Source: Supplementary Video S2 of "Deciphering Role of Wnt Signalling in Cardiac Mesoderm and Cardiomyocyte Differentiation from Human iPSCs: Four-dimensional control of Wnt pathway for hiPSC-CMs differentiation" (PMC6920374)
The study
The authors direct human induced pluripotent stem cells towards cardiomyocytes with small molecules. CHIR99021, a GSK3β inhibitor, turns Wnt signalling on; IWR1 later turns it off. They vary the dose and timing of CHIR99021 and test what this does to differentiation.

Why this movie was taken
It shows a live culture from the group called Gi(10/2): 10 µM CHIR99021 for 24 h, then 2 µM for 48 h, then 10 µM IWR1 from day 3. Video S1 is the comparison group with no CHIR99021 in the 48 h maintenance period. The protocol is a monolayer on Matrigel-coated plastic. It is a single-panel transmitted-light view (apparently phase contrast), with no fluorescent marker named. The file has 298 frames, 1200 x 675 pixels. The donor line (cardiac or dermal fibroblast origin), the day of filming, frame interval, magnification and scale are not given, and no clock or scale bar is visible in the two frames checked.

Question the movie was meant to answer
What does the culture look like after this treatment, and does any part of it move; if so, where, in what pattern, and how regularly?

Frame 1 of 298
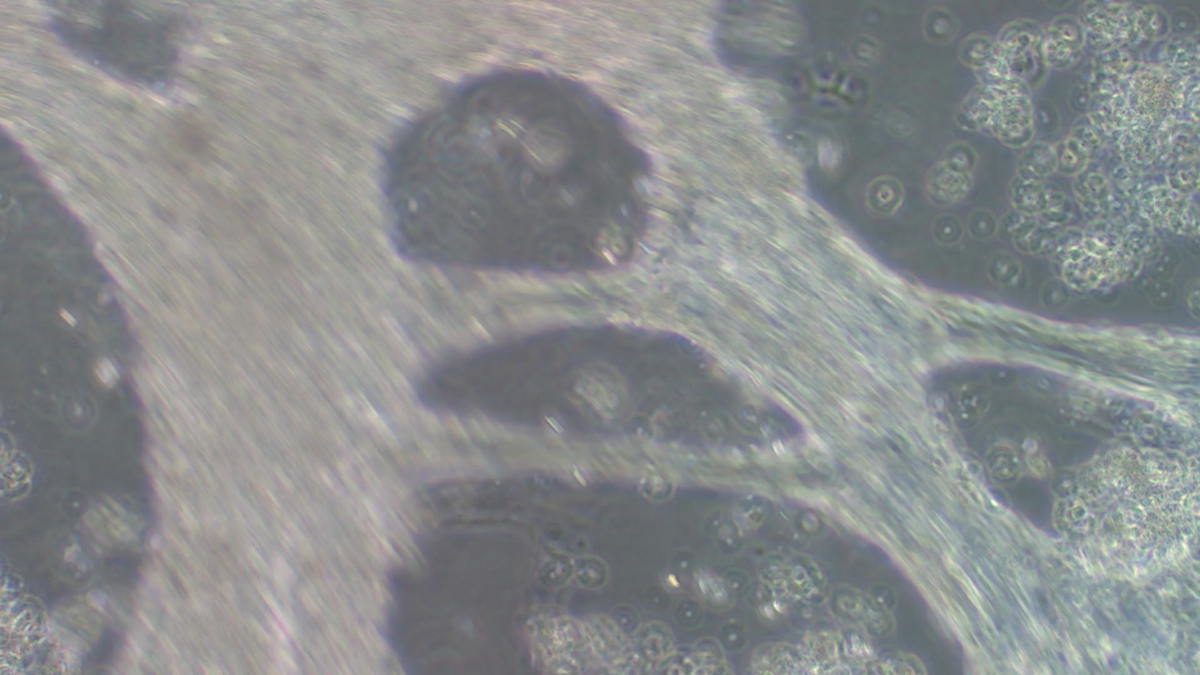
The culture is a human iPSC-derived sheet pushed toward heart muscle: Wnt activation by CHIR99021 drives cells into mesoderm, the low maintenance dose prolongs that signal, and IWR1 then blocks Wnt so that cardiac mesoderm can become cardiomyocytes. In such cultures generally, cardiomyocytes fire spontaneous action potentials, calcium entry triggers sarcomere shortening, and gap junctions spread excitation so that connected cells beat together. The movie tests whether this tissue does so, and how regularly.

Here the cells are no longer an even monolayer. They have consolidated into a thick, dense network of broad bands and thinner bridges around smooth-edged, cell-poor gaps, a shape suggesting that the tissue pulls on itself and is anchored at its junctions. Rounded, refractile cells lie in clumps in the gaps; they are probably dying or detached, a common by-product of these protocols, though nothing here tests viability.

The tissue may already be moving: specks in the left and central parts are drawn into parallel diagonal streaks, while rounded cells at the right stay sharp. That difference argues against simple stage shake and fits a local contraction or relaxation during exposure. Some of the streaking could be real cell alignment, and one frame cannot show rhythm. Without a marker, cardiomyocyte identity remains an inference.

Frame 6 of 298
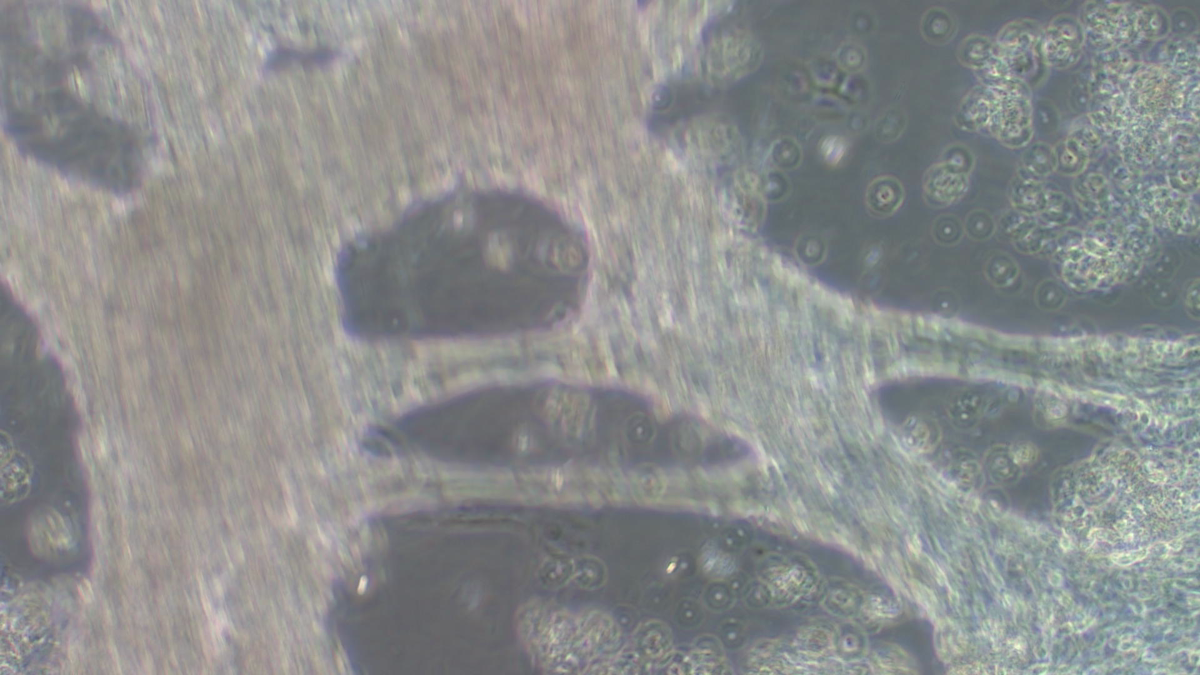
The sheet is moving actively and as one connected tissue. The bands sweep to the left, then turn and travel downward at a fairly even pace; one downward step looks twice as long only because a camera frame seems to be missing there, so it is not a burst of force. Rounded-cell clumps in the upper right and lower gaps keep their places, so this is not stage drift: much of the network slides freely over its surroundings, while the right-hand strands barely move at their far ends and are probably tethered there.

The tissue also deforms: the upper gap loses about a quarter of its height because its upper rim descends further than its lower rim. The streaks turn with the direction of travel, which settles the earlier doubt: they are mostly motion within an exposure, so displacement is far too quick for migration.

This fits a cardiomyocyte-type contraction. The curved path suggests that regions shorten or relax at different moments, but whether this area contracts or is being pulled from elsewhere is unclear, and no repeat has yet shown rhythm.

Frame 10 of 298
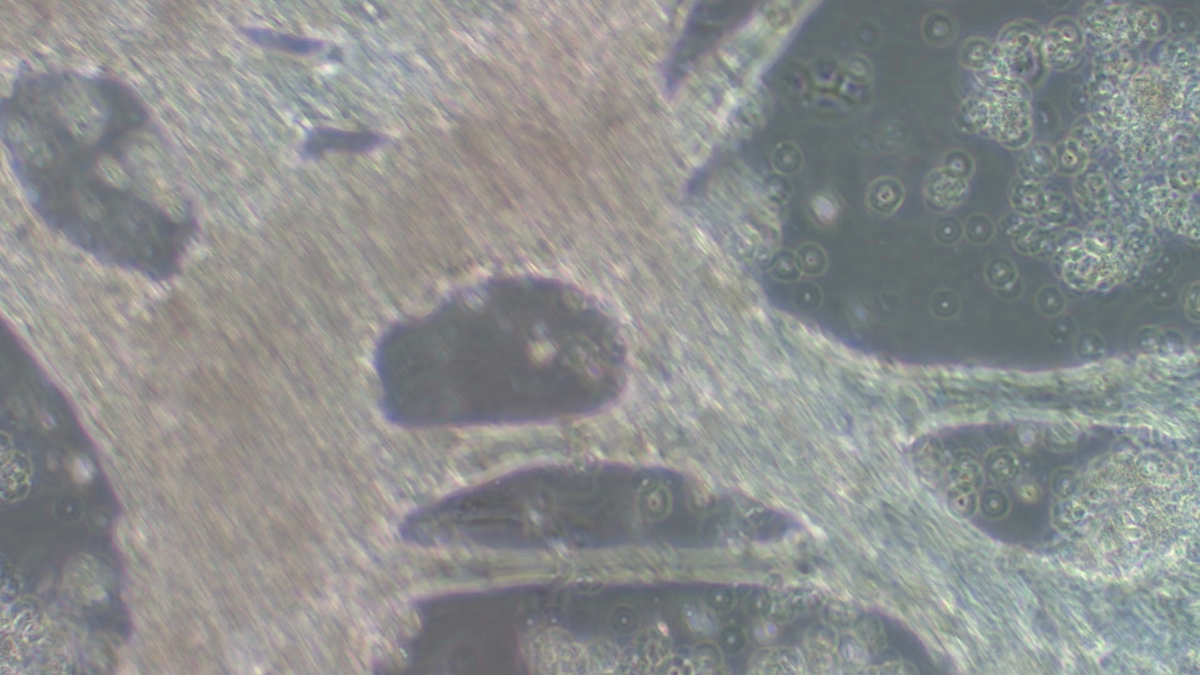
The network is still travelling in one continuous movement, but it is slowing. Its path keeps curving, nearly straight down at first, then increasingly down and to the right, while its speed falls by about a quarter (the last step only looks larger because a frame seems to be missing). This central region is now mostly carried rather than deformed. The gap that had been flattening keeps its height and width, and it travels almost in step with the lens-shaped gap below and the far-left gap. Slowing transport without local shortening favours relaxation and elastic recoil, with the force arising largely outside the view, though a fading pull or weak local shortening cannot be excluded.

The bridge between the lower gaps slides across a rounded cell that holds its position, so this strand is probably suspended above the substrate. Toward the right, the strands move progressively less, so tissue there must stretch or shear against its probable anchorage.

Such swift, coordinated transport fits force passing through mechanically joined cells, but says nothing directly about electrical coupling. The tissue has not yet returned, so rhythm remains untested.

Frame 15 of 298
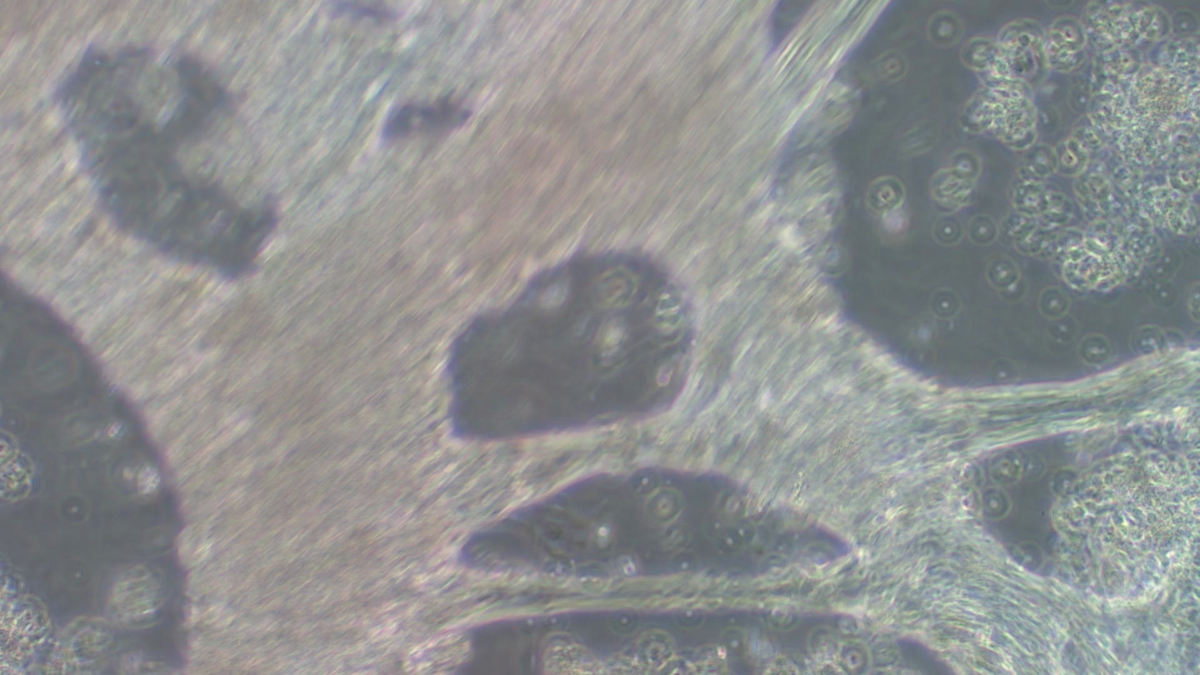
The network has turned around. Its downward travel slows and gives way to a rightward slide, then the tissue swings up and to the right, gathering to nearly twice its slowest speed as the turn completes. With the earlier leftward and downward strokes, it has now traced most of a loop, as expected if different regions shorten and relax out of step.

The central gap also reopens, regaining roughly a quarter of its height. Its upper rim starts rising while the lower rim is still settling, and the bridge below the lens-shaped gap lags further behind. The reversal therefore reaches the upper tissue first. This could be relaxation with elastic recoil, or a fresh contraction pulling from above and to the right; the late acceleration leaves the second possible.

The advancing edge slides over stationary rounded cells in the upper-right gap, and the small gap beside the tethered strands narrows, so tissue there is now pushed toward its probable anchorage. One reversal is not yet a rhythm.

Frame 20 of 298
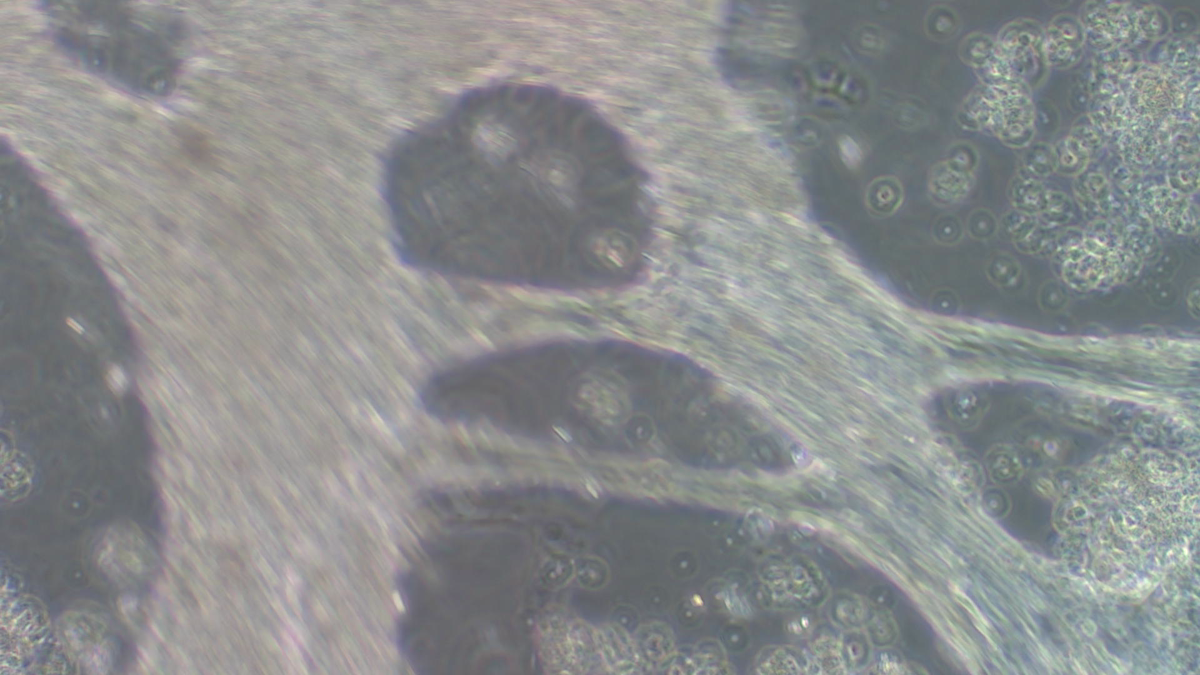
The network completes its first loop: it is carried upward, curves back to the left, and arrives almost exactly where the movie began, with the central gap the same size and shape as at the start. It first rises slightly rightward, then straight up, then increasingly leftward, gaining about 40% in speed before levelling off. Passive recoil usually slows as tension runs down, so this acceleration favours an active pull, probably by a contraction mostly above this view whose direction shifts from slightly right to left, although release of an opposing contraction remains possible.

The tissue stretches as it travels. The central gap first grows taller by about a sixth, then gives back part of that height while it widens by about an eighth, and its notched outline rounds up. At the right, the strand junction moves less than the central tissue and the small gap beside it widens again, while neighbouring rounded cells stay put; these strands are probably taking up load against their anchorage.

After leftward, downward, rightward and upward strokes, the return to the starting place and shape makes one full cycle. That is a strong hint of a repeating beat, but one cycle does not measure a rhythm.

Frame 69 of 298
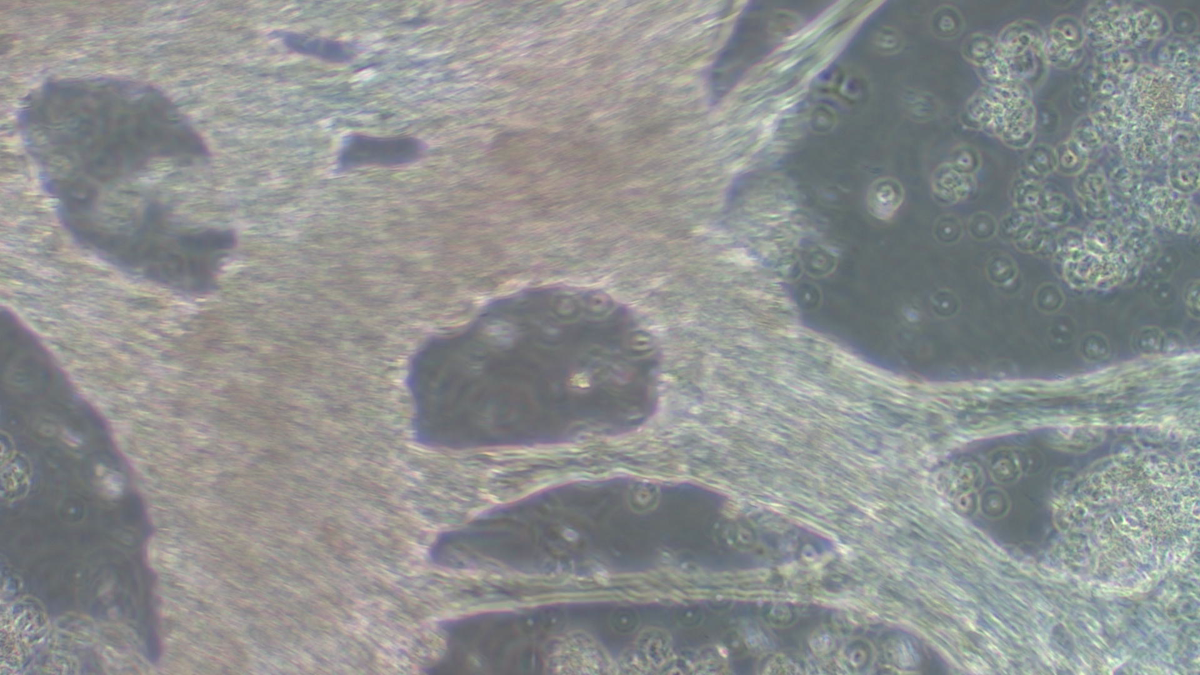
The network is beating repeatedly, and this interval supplies the rhythm the earlier notes lacked: the tissue runs the same closed loop (right, up, left, down) about every 19 frames. The deformation recurs too: the central gap's upper rim rises before its lower rim, the gap opens by about 40%, then flattens again. Gaps and a strand swung in from above are phase differences, while the overall architecture and attached rounded cells show no lasting change.

The upward stroke is the fastest part; the descent is slower and runs down into a rightward creep at about a third of top speed, the phase caught now, where the tissue looks sharpest. The tissue never quite stops, so there is no clear standstill between beats. This probably reflects contraction, largely above this area, followed by slower relaxation and elastic recoil.

The right-hand junction rises less than half as far as the central tissue, although it still swings sideways about three-quarters as far, so the anchorage there restrains it mainly against the upward pull. Such stereotyped beats suggest a consistent activation sequence, probably from a cardiomyocyte pacemaker, though neither electrical activity nor calcium is shown. Without a frame interval, no beat rate can be given.

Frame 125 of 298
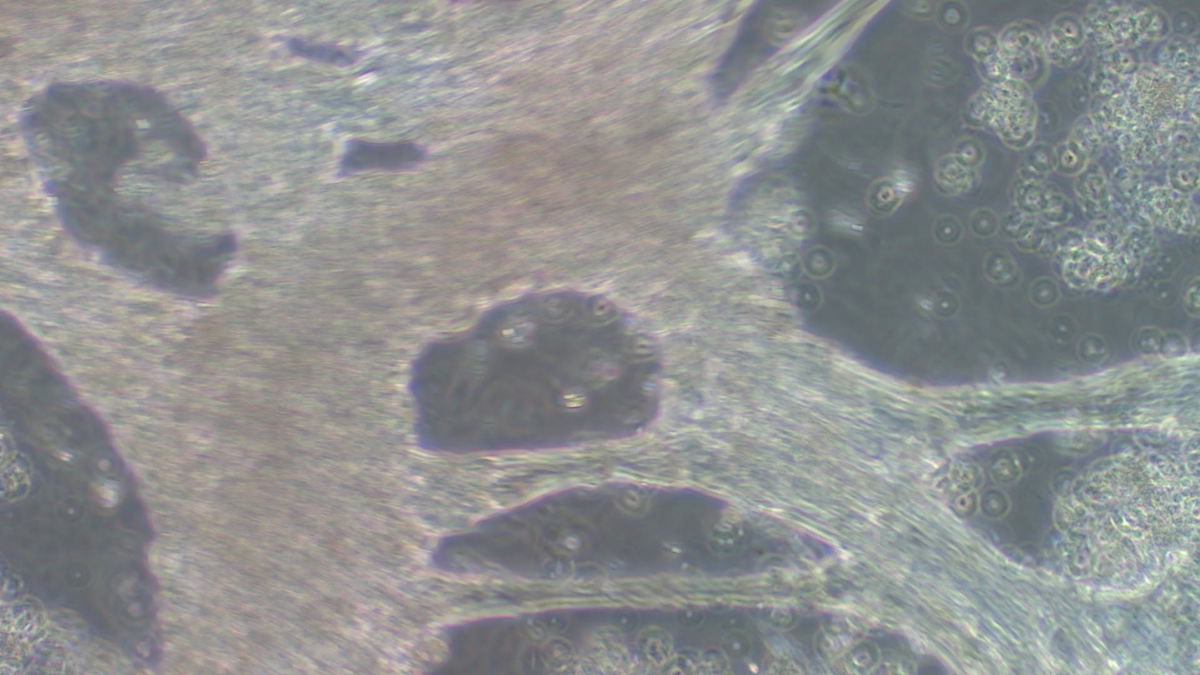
The tissue keeps its rhythm without visible drift or fatigue. After about three more beats at the earlier pace of roughly 19 frames, the network is back almost where it was, with the same bridges, gap outlines and right-hand anchorage. Such repeatable return suggests a stable pacemaker and elastic tissue that recovers between beats, although irregularities too small to see here remain possible.

The latest beat also separates stretch from transport. The central gap opens by roughly 40% during the fast rightward and upward stroke, yet it regains its resting height while the tissue is still displaced up and to the left. The lower gap is widely open then. Strain therefore probably moves through the network from upper to lower regions, and the slower return mostly carries tissue that has already relaxed locally.

Loose material is the exception. The clump in the upper-left gap now lies closer to that gap's right rim, probably because it is loosely attached and is being jostled, and a blurred cell in the upper-right gap has moved up past an attached neighbour it had overlapped. Attached rounded cells keep their places.

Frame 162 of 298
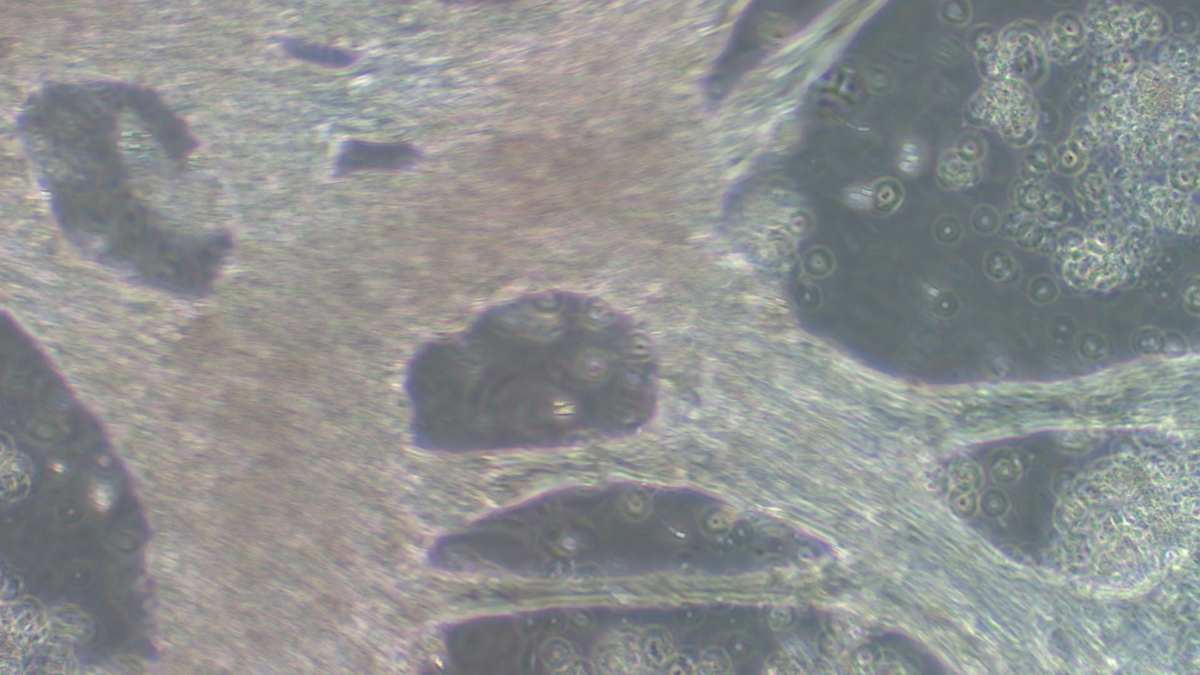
The tissue is holding a steady beat: the network comes back to almost the same resting shape, and the 37 frames since the last note fit two beats at the earlier pace of about 19 frames. The central gap has recovered its resting height, and the bridges are intact, so these beats leave no visible tearing or net shortening.

The latest beat repeats the established order. The gap stretches by about a third during the fast right-and-up stroke and is back near resting height while the tissue is still displaced up and left. This supports a consistent activation sequence, with elastic recovery between beats.

The cells in the gaps behave in two ways. Some keep their places, probably attached to the substrate. Others, including a bright one in the central gap, travel with the network, so they are probably loose and dragged by medium, or held by fine matrix. The upper-left clump has shifted again and now reaches further toward the upper rim, which fits loose attachment.

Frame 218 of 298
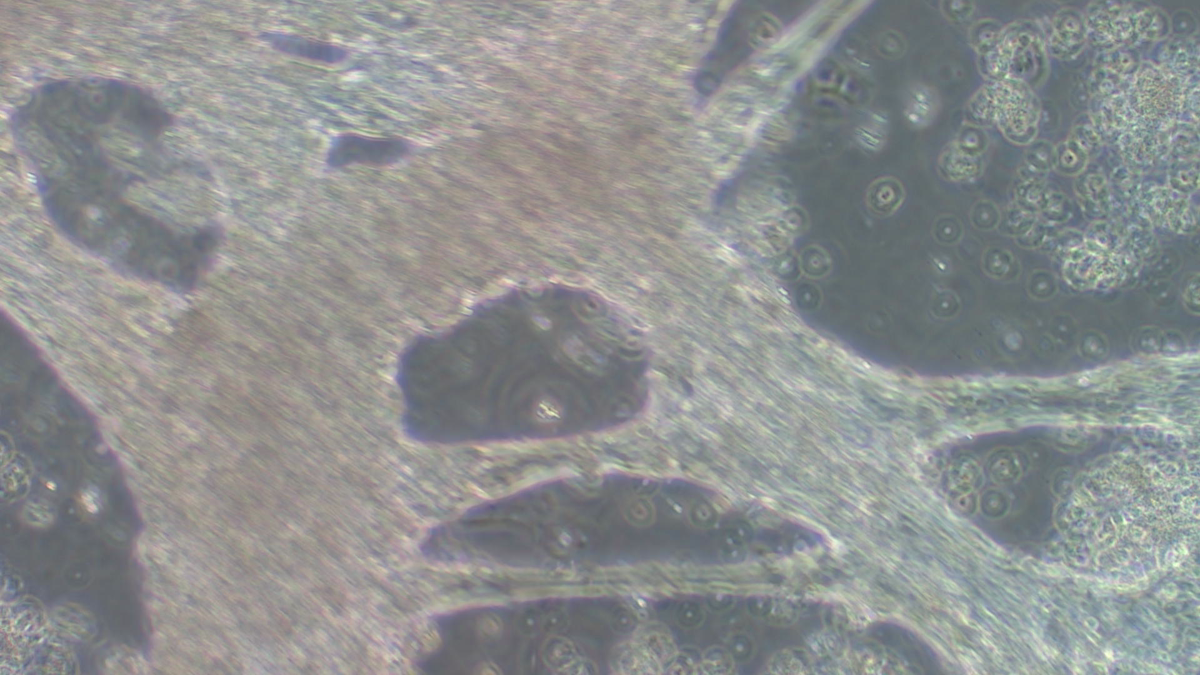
The network keeps beating at the same pace and with the same pattern. The 56 frames since the last note fit three beats of about 19 frames, and the tissue is almost back at the same resting shape. The central gap's resting height and width are essentially unchanged, and the bridges and right-hand strands remain intact, so nothing suggests fatigue, tearing or lasting shortening.

The latest beat again stretches the central gap by about a third during the fast right-and-up stroke. Its height has nearly recovered by the leftmost part of the loop, before the tissue slows into rest. This repeatability fits a single dominant pacemaker driving a mechanically joined sheet, although excitation itself remains unseen.

Lasting change appears mainly among loose material. Two blurred cells in the upper-right gap have drifted upward past attached neighbours that stayed put; they are probably floating above the focal plane, moved by beat-driven flow or a background current. The upper-left clump has also been reshaped again, consistent with loose attachment.

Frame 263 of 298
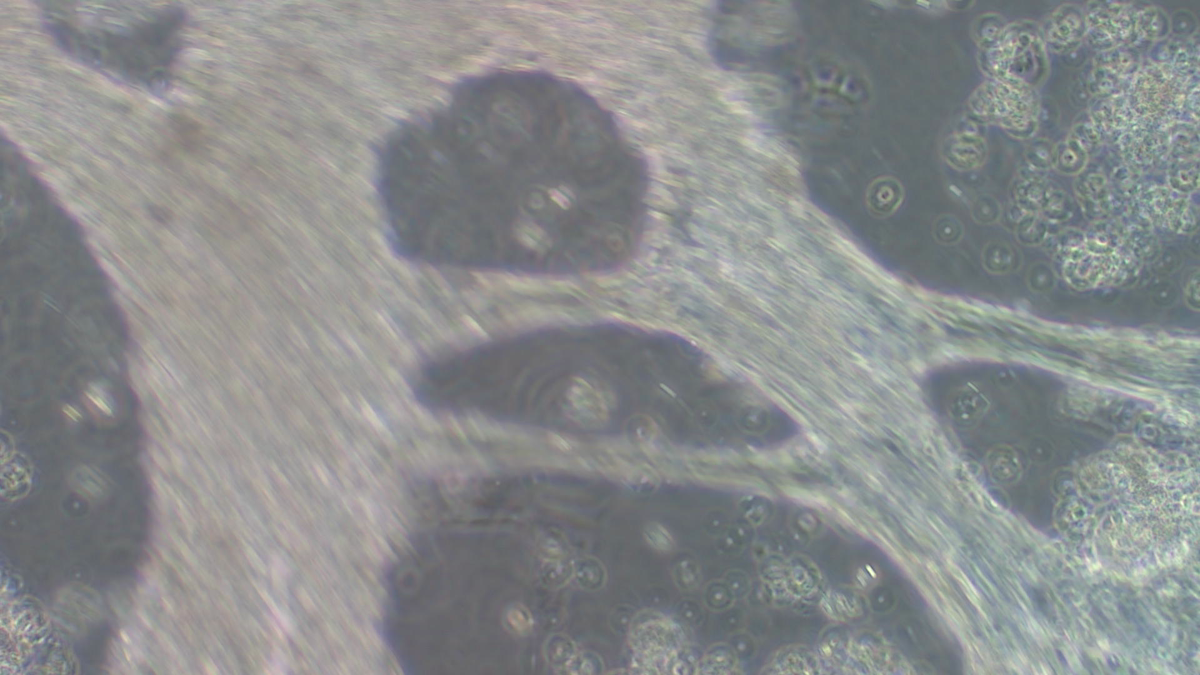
The network is caught near the top of another upward stroke, already swinging left, with no loss of pace: two full cycles of about 19 frames fit since the last note, followed by roughly 40% of the next. At rest its shape and position again nearly match the last note, and one beat ago at this phase the same stretched shape appeared, so the tissue shows no visible fatigue or tearing.

The central gap gains about 40% in height during the fast rise, then gives back a little while it widens by nearly a tenth, consistent with a regular order of regional pulls. The strand beneath the lens-shaped gap also tilts: its left end is lifted with the main band, while its right end, nearer the probable anchorage, rises only about two-thirds as far. The bridges therefore probably transmit uneven force and act as hinges. Each rise takes seven or eight frames and each return about eleven, and the tissue moves nearly twice as fast at its upward peak as at its downward one, fitting contraction followed by slower relaxation.

Attached rounded cells remain in place; the blurred ones in the upper-right gap drift further upward, supporting free flotation.

